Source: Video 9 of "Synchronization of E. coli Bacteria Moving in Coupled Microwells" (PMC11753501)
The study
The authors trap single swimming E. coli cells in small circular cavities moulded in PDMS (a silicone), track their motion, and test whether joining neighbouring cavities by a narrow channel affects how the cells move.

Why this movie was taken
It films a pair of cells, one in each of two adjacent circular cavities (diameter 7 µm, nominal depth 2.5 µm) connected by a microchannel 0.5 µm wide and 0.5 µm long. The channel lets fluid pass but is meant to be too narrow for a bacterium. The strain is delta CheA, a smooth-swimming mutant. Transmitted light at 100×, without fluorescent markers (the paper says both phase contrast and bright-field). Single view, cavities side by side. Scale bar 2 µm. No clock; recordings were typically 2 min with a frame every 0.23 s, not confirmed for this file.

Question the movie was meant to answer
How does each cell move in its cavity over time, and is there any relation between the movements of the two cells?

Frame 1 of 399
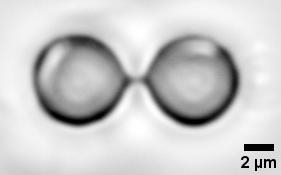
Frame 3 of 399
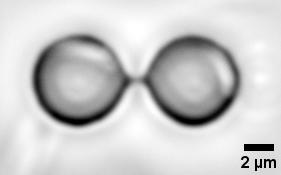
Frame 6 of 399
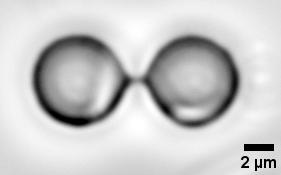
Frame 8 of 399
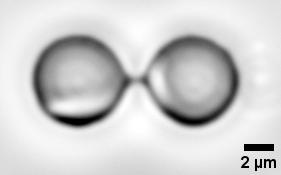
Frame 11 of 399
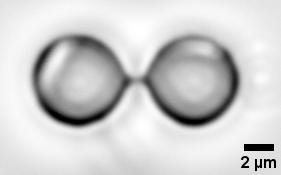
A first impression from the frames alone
Two cells of unequal length keep the same pace and a bounded phase, with long plateaus and reversible slips. By my tracking notes, both cells circle clockwise in about 10 frames and make 31.7 and 31.6 circuits by frame 312. The shorter cell's lead wanders from about 25° behind to about 115° ahead but never reaches a full turn. It holds at 20-30° over frames 80-132 and near zero over frames 232-290. Loose hydrodynamic synchronization would give plateaus, slips and returns. Near-synchrony with both cells turning the same way is also the opposite of a meshed-gear arrangement, because wall-side motions oppose each other at the channel. However, the wandering in this one movie is no smaller than a random walk between two equally fast swimmers would give.

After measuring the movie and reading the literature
Paired swimming bacteria keep pace, loosely in step
Two bacteria circling in joined tiny wells stay loosely in step for about 32 laps, as the source paper plots, but this one recording cannot separate weak coupling through the channel from two cells that happen to swim equally fast.

What cannot be shown comes first. Nothing measured in this movie demonstrates that the two cells feel each other, and the decisive controls (blocked channel, long speed-matched unconnected pairs) are not available.

Two smooth-swimming E. coli circle clockwise in joined 7 µm cavities. I subtracted the empty cavity and followed each bright body around its wall; tracks are clean to frame 312 apart from frames 130-133 of the right cell. The first reader's numbers hold: 31.7 and 31.6 circuits; the right cell's lead runs from -32° to +115° and returns, steady at 14-27° over frames 80-132 and near zero over 232-290. There are no full-turn slips. The lead seems to stay bounded after another bacterium enters, though tracking there is weaker.

Does bounded phase mean coupling? Shuffling each cell's speed fluctuations independently gives an equally small range in about a quarter of runs; a return test gives p=0.37 and speeds are uncorrelated. Shifting one cell by 20-40 frames gives as small a range. A noisy locking fit gives 0.115 rad/s with an interval reaching zero. Simulations show coupling of 0.26 would have held the lead tighter than seen, so strong coupling is disfavoured; about 0.1 and zero both fit.

The controls do not rescue the claim. In Video S1 two unconnected, speed-matched pairs wander 31-55° in 30 frames against 23-58° here, though that is only two pairs and short. Video S7 drifts freely, but its cells swim at 22 and 13°/frame. Connected Video S8 shows phase-dependent drift (p 0.02-0.04), yet its best lock phase is 273°, not zero, and with zero imposed the support vanishes. Bounded phase was thus found in one of two connected pairs.

The source paper already contains the result. Figure 4b,c is this trace, with the excursion at about 12 s, explained as noisy locking near zero. Its flow model predicts in-phase locking for two clockwise swimmers, so no meshed-gear arrangement was expected. Histograms pooled over pairs sharpen with shorter channels; that, not this movie, is the support for coupling. I put weak coupling at about 50% and a chance speed match at about 43%. Volvox and Chlamydomonas flagella show the same lock-and-slip behaviour.

What remains is a caution: 75 seconds of one speed-matched pair cannot establish synchrony.

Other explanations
1) Two uncoupled cells with equal speeds (about 43%). For: independently resampled cells stay within 147° in 24-29% of runs, order parameter p 0.17-0.20; return-to-mean test p=0.37; 10-frame variance additive, 304+316 against 591 deg². Rate correlations 0.01-0.29, all p>=0.42. Time-shifted pairing is as tight: 91° at -20 frames, 101° at -40, 99° at 0. Two unconnected pairs in Video S1 matched to <1°/frame wander 31-55° (median 43°) over 30 frames, against 23-58° (median 40°) here; over windows with net drift <1°/frame this pair's median is 26°. These are short windows, 8 µm cavities and 2 pairs, so weak evidence. Detrended cells from different cavities range 64-214°, this pair 106°. Against: needs chance speed matching and does not explain the pooled channel-length effect. Choosing a showcase movie makes chance matching likelier (inference).
2) Shared external drive (about 5%): disfavoured by absent same-time rate correlation.
3) Tracking or splicing artefact (<2%): tracks continuous and frame differences never near zero.

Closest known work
PMC11753501 (opened, source): same pair, trace and explanation; nothing is left as new except the single-pair null tests. PMC4113993 (opened, passages): separate Volvox cells lock, slip or drift with distance through fluid alone; same dynamics, but eukaryotic flagella and with distance varied in the same pair. PMC3973360 (opened, passages): phase slips in Chlamydomonas flagella of one cell. PMC7616080 (abstract only, not opened): antiphase synchrony in a Chlamydomonas mutant.

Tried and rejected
Partner-phase regression in Video 9: left cell R² gain 0.021, p=0.014; right cell p=0.075; phase-difference terms p=0.76 and 0.50. One of four tests, uncorrected, not believed. Video S8: left cell phase-difference p=0.016, right p=0.22; lock phase 273° contradicts in-phase locking. My earlier use of S8 as support for in-phase coupling is withdrawn. Plateaus as proof of locking: rejected, free walks also pause. Video S7 as a control: rejected, speed mismatch. Video S1 as a control: run; 8 usable tracks, 20 overlapping pairs, only 2 speed-matched, 67 frames.

